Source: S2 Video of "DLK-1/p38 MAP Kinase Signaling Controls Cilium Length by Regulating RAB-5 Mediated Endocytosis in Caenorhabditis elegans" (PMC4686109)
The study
The authors look for genes that modify the short sensory cilia of C. elegans carrying a dominant active G protein alpha subunit (gpa-3QL), and test the part played by a MAP kinase pathway that includes the MAPKKK DLK-1.

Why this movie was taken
It is part of the description of where DLK-1 is found in a ciliated sensory neuron. A wild-type animal expresses DLK-1 fused to GFP from the gpa-4 promoter, which drives expression in the ASI pair of amphid neurons. Single panel, one greyscale channel: brightness reports DLK-1::GFP; no other marker is present. The field shows the cell body of an ASI neuron; processes leaving it are not labelled as axon or dendrite. Spinning disk microscope, 100x objective, 300 ms exposure, 150 frames, played at 7 frames per second. The real interval between frames is not stated (about 45 s in total if exposures were back to back). No clock or scale bar; orientation is not given.

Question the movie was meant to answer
How is DLK-1::GFP distributed in the ASI cell body, and does this distribution change over time?

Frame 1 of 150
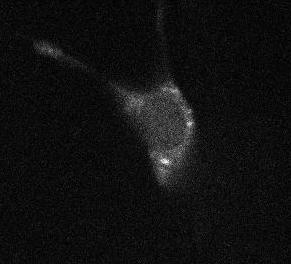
The ASI neuron holds DLK-1::GFP mainly in its cytoplasm, partly diffuse and partly gathered into discrete bodies. ASI is a bipolar amphid sensory neuron: its dendrite runs to the nose and ends in a cilium, and its axon enters the nerve ring. DLK-1 is a MAPKKK; in other C. elegans neurons it acts through MKK-4 and the p38-type kinase PMK-3 in axon regeneration, synapse development and microtubule remodelling. Here it is being tested for a part in setting cilium length, so where the soma keeps it, and whether it moves, bears on how it might act.

In this frame the kinase outlines a thin shell of cytoplasm around a large, dimmer oval, probably the nucleus. The oval is not black, so some DLK-1 may be nuclear, although out-of-focus cytoplasm could add to that signal. The strongest accumulation sits in the cytoplasm at the tapered pole, with a smaller one in the rim alongside the nucleus. These could be vesicle-associated pools, protein assemblies or aggregates favoured by transgene expression; one marker cannot tell. DLK-1 also enters two processes, one faint, the other with a brighter distal stretch. Following frames will show whether the puncta are anchored or travel.

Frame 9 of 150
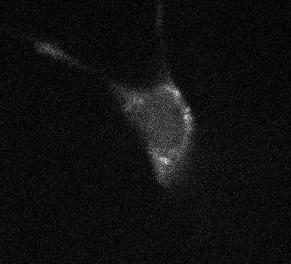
ASI keeps its largest DLK-1 pool in place while one smaller body in the thin cytoplasm beside the nucleus moves toward its neighbour within seconds (about 2.4 s if exposures were back to back). The accumulation at the tapered pole stays put but becomes dimmer and less compact, through loosening, slight defocus or bleaching. In contrast, the bright punctum in the perinuclear rim holds its position at first, then blurs into an elongated patch and shifts by about a tenth of the nucleus's length toward the fainter process. It now lies beside a weaker body that was already there at the start, so it probably did not split to make the pair. The accumulation at the base of that process shifts slightly the opposite way, and the pole pool does not shift at all, so whole-cell drift does not explain this.

The change suits a small DLK-1-bearing body making a short step in crowded cytoplasm, perhaps as a vesicle pulled by a motor, though a focus change could add to the blurring. I cannot follow any punctum into a process, and the brighter stretch of the other process stays where it was. The presumed nucleus remains dim, with no sign of DLK-1 entering it.

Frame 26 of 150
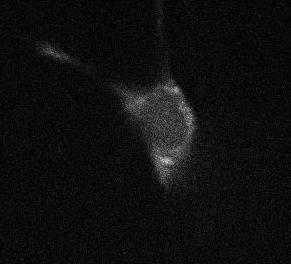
ASI brings two neighbouring DLK-1 bodies in the perinuclear rim together and then lets them part. They become one compact body within about a second (if exposures were back to back). That body stays almost in place for another second, then its bright part creeps back along the rim, away from the fainter process, by about a seventh of the nucleus's length over roughly 3 s. It fades on the way and leaves a weaker body at the meeting site. The rim around it and the pole pool keep their signal, so neither bleaching nor whole-cell defocus explains the change.

Two bodies that met, overlapped and separated would fit this better than disassembly into the cytosol. The creep is slow and follows the opposite step seen just before, so it looks like back-and-forth movement of a tethered or intermittently pulled body rather than a sustained run. In the other process, a small DLK-1 body on the soma side of the bright segment also seems to creep slowly toward the soma.

The pole pool changes shape slightly but persists, as does a weaker accumulation at the base of the fainter process, which suggests these are more stably held. The pole pool's earlier dimming has not continued, which argues against steady dispersal.

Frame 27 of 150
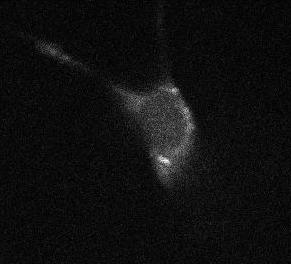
ASI probably did not redistribute its DLK-1 in this single-frame step (about 0.3 s if exposures were back to back); more likely the cell shifted or tilted slightly through the thin focal plane. The pole pool sharpens into a brighter, short bar, and the accumulation at the base of the fainter process tightens at the same moment. That process dims, while the other now shows DLK-1 along much of the stretch joining its bright segment to the soma. Local clustering at the pole could add to this, but it would not explain matched changes at opposite ends of the cell.

DLK-1 therefore probably fills that second process fairly continuously, and the apparent distal enrichment noted earlier may partly reflect which stretch was in focus. The earlier dimming of the pole pool now looks more like defocus than loosening. The perinuclear rim stays patchy: the weaker body at the meeting site remains, and the one that crept away from it is no longer distinct.

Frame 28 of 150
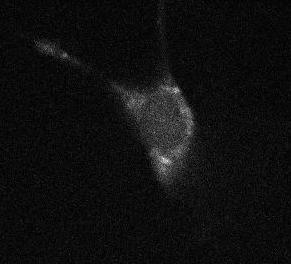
ASI shows no lasting redistribution of DLK-1 here. Part of the previous step's change reverses within one frame (about 0.3 s if exposures were back to back): the pole pool becomes dimmer and less compact, and the fainter process regains its signal. A small shift or tilt of the cell through the focal plane explains these changes better than clustering followed by dispersal. The stretch joining the other process to the soma keeps most of its signal, so it does not follow the tilt closely. The pole pool and the accumulation at the base of the fainter process stay where they were, so both still look stably held.

DLK-1 now outlines the presumed nucleus more completely, its cytoplasmic band curving round toward the pole, which fits a mainly cytoplasmic kinase. The other process shows a small bright spot on the soma side of its bright segment, probably the DLK-1-bearing body seen creeping there earlier; one frame cannot show whether it is still moving.

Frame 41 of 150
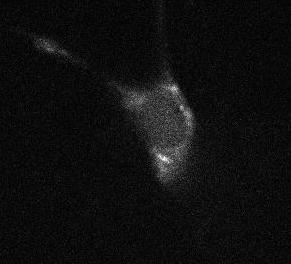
ASI keeps the same overall DLK-1 layout over these roughly 4 s (if exposures were back to back), while the pole pool gradually resolves into a brighter, oblique bar, mostly in the second half. The accumulation at the base of the fainter process does not tighten with it, so local compaction or turning of DLK-1-bearing material is possible. However, that process dims again, as it did when a bar appeared earlier, so a slight tilt could instead be bringing the same elongated structure into focus. Its return at the same site favours a persistent assembly or membrane-bound cluster.

In the perinuclear rim, two DLK-1 bodies settle side by side midway along the nucleus and hold those sites, flickering in sharpness but not in position. A third appears between them and the base of the fainter process and edges very slightly toward that base. The spot in the other process stays visible for most of the interval and creeps a little toward the soma before fading, far too slowly for an uninterrupted motor run. The presumed nucleus gains no DLK-1.

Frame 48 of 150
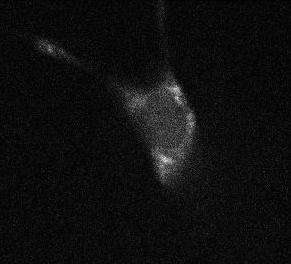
ASI moves one DLK-1-bearing body along the perinuclear rim into the cluster at the base of the fainter process over these roughly 2 s (if exposures were back to back). The body that appeared between the mid-rim pair and the base travels about a sixth of the nucleus's length toward that base. It arrives by the current frame as a tail on the cluster, leaving a weaker gap behind it. The mid-rim pair and the pole pool do not shift, so neither drift nor rotation of the whole cell explains this. A vesicle or assembly pulled briefly along the cytoskeleton fits, though a single label cannot name the carrier.

The pole pool flickers between a compact bar and a broader patch at one site, so the bar seen earlier was not the start of progressive compaction. This still fits a tethered assembly or membrane-bound cluster.

The other process now shows its brightest spot within the bright segment itself, distal to the body that crept toward the soma. These are two different DLK-1 concentrations, and the smaller one is only faint here.

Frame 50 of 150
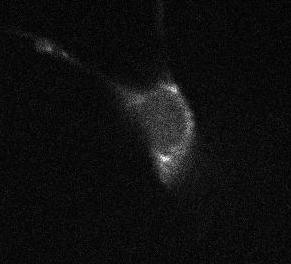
ASI probably shifts or tilts slightly through the thin focal plane again. Little changes at first; then, in a single frame (about 0.3 s if exposures were back to back), the cluster at the base of the fainter process looks compact, the pole pool sharpens and that process dims. The pole and the fainter process changed together in the same way at frame 27. Unlike then, the stretch joining the other process to the soma hardly changes, so the match is only partial. The body that reached the base cluster is not distinct here. It may be fully overlapped by the cluster, or may have left this slice.

The rim looks smoother, with its mid-rim bodies less sharp. In the other process, a smaller DLK-1 spot is clear again on the soma side of the main one, near where the creeping body was last seen, and thin signal continues beyond the bright segment. This supports DLK-1 filling the process, with local swellings or attached bodies.

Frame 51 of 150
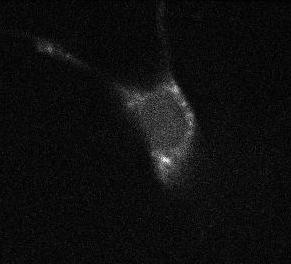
ASI largely reverses the last step within one frame (about 0.3 s if exposures were back to back), again probably through a slight tilt rather than transport of DLK-1. The compact body at the base of the fainter process weakens and elongates along the rim, and that process becomes clear again. Unlike at frame 28, however, the pole pool stays bright and compact, and the stretch joining the other process to the soma does not weaken. Not all parts of the cell therefore follow one tilt; the pole pool may sit near the pivot, or its DLK-1-bearing material may rearrange somewhat independently.

In the rim, a small body stands apart from the base cluster again, close to the path of the one that had just reached it, so that body probably never fused. The mid-rim pair is also visible at its usual sites, which makes the smooth rim of the previous frame a matter of focus or noise. Both spots in the other process remain; the smaller lies marginally nearer the soma, too little to call transport.

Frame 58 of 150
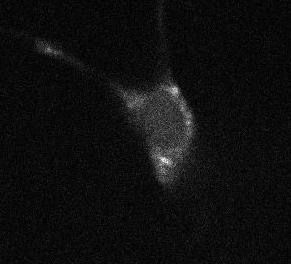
ASI sends a faint DLK-1-bearing body out along the fainter process, the first clear run away from the soma. The body leaves the region beside the base cluster in the first frames and advances steadily for about 2 s (if exposures were back to back), covering more than half of the nucleus's length, while the process around it does not move. This pace, roughly a tenth of the nucleus's length per frame, is much faster than any shift in the rim and suits motor-driven transport of a vesicle or assembly. In the companion recording of an ASI dendrite, DLK-1 puncta likewise run toward the ciliary end. This process is not identified here, so I cannot say whether the cargo heads for the cilium or the axon.

Meanwhile the small body beside the base cluster edges the other way along the rim, toward the mid-rim pair, and blends into the rim in the final step. The base cluster, mid-rim pair and pole pool do not shift with it, so this is local, back-and-forth movement. The pole pool remains a compact bar, supporting a tethered structure. The smaller spot in the other process is no longer distinct.

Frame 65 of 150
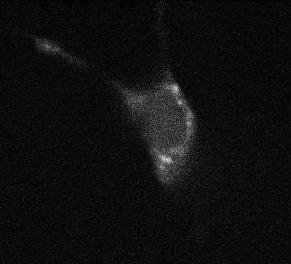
ASI gains a distinct DLK-1-bearing body in the perinuclear rim, just beyond the base of the fainter process, while its main pools stay where they were. For about the first second (if exposures were back to back) this stretch of rim is smooth. A faint patch then appears and sharpens nearly in place over about three frames, becoming a small punctum by the current frame. Its gradual appearance at one site suggests a vesicle or assembly rising into the thin focal plane, or local clustering, rather than a run along the rim. It lies near where the last one blended into the rim, so that body may simply have gone out of view. The mid-rim pair persists throughout.

Out in the fainter process, the travelling body slows within the first few frames, and a weak patch then lingers about midway along the visible stretch. The cargo may pause there, though it is now close to the noise.

The base accumulation stretches toward the new punctum in the last two frames, so release of material from there is possible, but no body crosses the gap. Tilt could contribute, since the pole pool loosens slightly at the end.

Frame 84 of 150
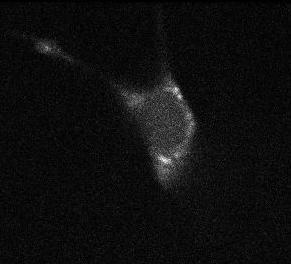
ASI moves one DLK-1-bearing body along the perinuclear rim back toward the cluster at the base of the fainter process, roughly halving the gap over about 6 s (if exposures were back to back). The punctum stays visible throughout and wavers for the first few seconds, then makes most of the approach in about a second, midway through. The base accumulation shifts slightly toward it, but the mid-rim pair and the pole pool stay put, so whole-cell drift cannot explain the approach. By the current frame the two nearly touch but remain distinguishable, so I cannot say that they fuse.

The step is a small fraction of the nucleus's length, and a tethered or intermittently pulled vesicle or assembly fits it better than an uninterrupted motor run. If this is the body that earlier edged away from the base, its motion is back-and-forth. A tilted cluster changing focus remains possible, though less likely given that the punctum stays sharp.

A second small body brightens in the rim close to the pole pool, nearly in place, about two thirds of the way through and remains beside it. The mid-rim pair softens at times but keeps its sites.

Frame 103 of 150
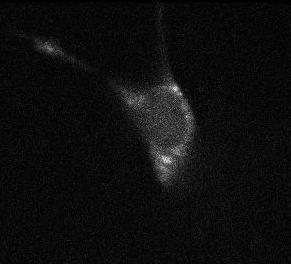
ASI starts two movements in the last second or two of this interval (about 6 s if exposures were back to back). A faint DLK-1-bearing body runs out along the fainter process, away from the soma, covering about half of the nucleus's length in some 1.5 s. Its direction and pace resemble those of the earlier run, so the soma repeatedly exports DLK-1-bearing cargo this way, probably by motor transport. At the same time the mid-rim pair, fixed for many seconds, begins to slide together toward that process. The base cluster and pole pool do not follow, so this is not drift. A shared carrier such as a membrane compartment or microtubule bundle, or local cytoplasmic flow, would move both bodies at once.

At the base of that process, the body that had approached weakens to a tail on the cluster, merges into one compact spot midway, then shows a short tail again. Two tethered bodies held close together fit this better than true fusion, which should not reverse so readily.

Near the pole, a rim body shifts a short way along the rim away from the pole pool, then blurs. The pole pool varies in shape but stays put. The other process shows no clear travelling body, and the presumed nucleus gains no DLK-1.

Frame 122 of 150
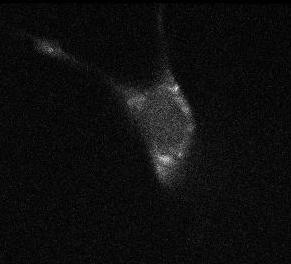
ASI continues to slide its mid-rim pair of DLK-1 bodies toward the fainter process, over about 6 s (if exposures were back to back). Both advance by roughly a seventh of the nucleus's length and keep nearly the same spacing. They now lie clearly closer to the base cluster, while a weaker spot behind them, the base cluster and the pole pool stay in place. Movement in step suggests that the two ride on one structure, such as a membrane compartment, or are carried by local flow; it is too slow for an uninterrupted motor run. Turning of the nucleus with attached material could also contribute.

The cluster at the base of that process rearranges. Its tail on the mid-rim side shortens in the first couple of seconds, and a new one extends over the presumed nucleus, toward the other process. This second tail then retracts, leaving a compact body that dims and looks uneven by the current frame. The switch of sides gives no support for the two bodies there having fused.

Near the pole, a rim spot sharpens, softens and shifts a little along the rim, ending nearer the pole pool. The pool turns from an oblique to a more transverse bar without leaving, so anchoring apparently still allows local movement.

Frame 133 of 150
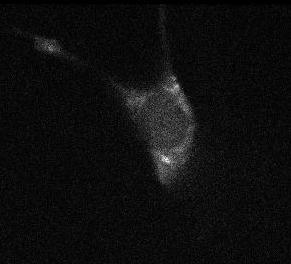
ASI sends another faint DLK-1-bearing body outward in the fainter process, seen along its distal stretch in the first half of these roughly 3 s (if exposures were back to back). It moves at about the same pace as the two earlier runs and in the same direction, which strengthens the case for motor-driven export. Nearer the soma, the base cluster stretches into the root of the process and a small spot brightens there, just beyond the cluster. That spot does not advance, so it looks held at the entrance, and it is not the travelling body, which was already farther out.

The pole pool is transverse at first and broadens, then becomes a compact oblique body in a single-frame step and stays compact. A tethered cluster turning within the thin plane would explain its repeated switches. The rim spot near the pole fades at about that step, and a weaker spot then appears slightly deeper, beside the pool. It may be the same body moving or another in focus, so I cannot say that it joined the pool.

The mid-rim pair stops sliding and holds its new sites closer to the base cluster. The other process keeps its DLK-1 spot in place.

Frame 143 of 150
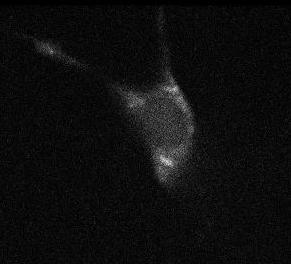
ASI holds its DLK-1 pools in place over these roughly 3 s (if exposures were back to back). The pole pool lengthens into an oblique bar, dims, turns briefly more transverse, then returns as a bright oblique bar longer than the body at the start. The last note's "packing" was therefore probably one view of a tethered, elongated cluster that pivots or crosses the focal plane, not lasting compaction.

The small DLK-1 spot at the root of the fainter process stays at one site for most of the interval, which makes a held body likelier than one entering the process. It disappears in the last step, as the base cluster flattens toward the presumed nucleus. Nothing appears farther along the process, so loss of focus or merging into the cluster is more likely than export.

The other process keeps its persistent spot, and the stretch on its soma side becomes clearer by the end, again consistent with continuous filling rather than a travelling body.

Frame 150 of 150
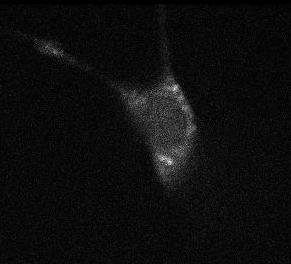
ASI ends the movie with its main DLK-1 pools where they began, over a last step of about 2 s (if exposures were back to back). The cluster at the base of the fainter process, flattened over the presumed nucleus at the start, gathers into a compact body on its rim side within two frames and stays there, so the flattening was not spreading or export. The pole pool keeps its oblique bar, with only small changes in brightness.

The row of small DLK-1 bodies in the perinuclear rim sharpens over the last two frames. The pair that slid toward the fainter process still lies close to its base, with a weaker spot left behind near mid-rim, so these are existing bodies coming into focus rather than new assemblies. The other process again links to the soma, supporting continuous filling.

Across the movie, DLK-1 stays mainly cytoplasmic, with larger tethered pools, small rim bodies that step or slide locally, and at least three faint bodies that ran outward along the fainter process. None was clearly seen to return, and the presumed nucleus gains no DLK-1.

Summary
ASI keeps DLK-1::GFP mainly in its cytoplasm: a diffuse pool fills the shell around the presumed nucleus and extends into both processes, and brighter bodies sit within it. In other *C. elegans* neurons DLK-1 is a MAPKKK acting through MKK-4 and PMK-3 [PMC4014440]; this movie shows where it is, not its activity.

Times assume back-to-back exposures. The largest pool stays at the tapered pole for all 45 s, switching between bar and patch, probably as a tethered cluster turns or crosses the focal plane. A second cluster stays at the base of the fainter process. Small rim bodies move between fixed sites: one steps to and from that base cluster (about 12–17 and 19–25 s), and a mid-rim pair, still for about 20 s, slides together toward it by over a quarter of the nucleus's length (about 28–37 s). At least three faint bodies run outward along the fainter process (about 16, 30 and 37 s), roughly ten times faster than that slide. Abrupt changes at frames 27–28 and 50–51 partly reverse within one frame, so slight tilt is likelier than redistribution.

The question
The movie answers this fairly well. DLK-1::GFP is mainly cytoplasmic, both diffuse and punctate, strongest at the tapered pole, and weaker over the presumed nucleus (frames 1, 28, 51, 103, 150). The distribution does change over time, locally: rim bodies meet and part (frames 7–24), reach the base cluster (frames 41–48 and 65–84), or slide as a pair (frames 96–124). Some DLK-1 also leaves the soma along the fainter process (frames 52–59, 98–103, 123–128). The main pools at frame 150 match frame 1, but the rim bodies have shifted.

A single thin plane and slight tilts still blur the finer changes, and the runs are faint. Without an organelle marker, the puncta could be vesicles, assemblies or overexpression aggregates. The unstated interval prevents firm speeds.

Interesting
1. DLK-1 leaves the soma in discrete bodies along the fainter process. All three clear runs go outward, and no return is clearly seen. In the companion recording of an ASI dendrite the puncta also run toward the ciliary end, so this process may be the dendrite, but the axon is not excluded. I am confident of the runs, not of the cargo or motor. Dendrite and axon markers, vesicle markers and motor mutants would test this.

2. DLK-1 holds a persistent, elongated pool at the tapered pole. It could be on Golgi, endosomes or a centrosome-related site, or be an aggregate. Mammalian DLK is palmitoylated, sits on Golgi membranes and puncta in cultured cells, and rides axonal vesicles [PMC11968826], so a membrane site is plausible. Co-imaging organelle markers with endogenously tagged DLK-1, plus photobleaching to measure exchange, would test this.

3. Two rim bodies slide together while the pools at either end stay put. They may share a carrier or ride local flow or nuclear turning; I am confident of the slide, not its cause. Labelled microtubules, endoplasmic reticulum and nuclear envelope would separate these. The presumed nucleus is dimmer than the cytoplasm but brighter than background, and a nuclear marker with z-sectioning would show whether some DLK-1 is inside.

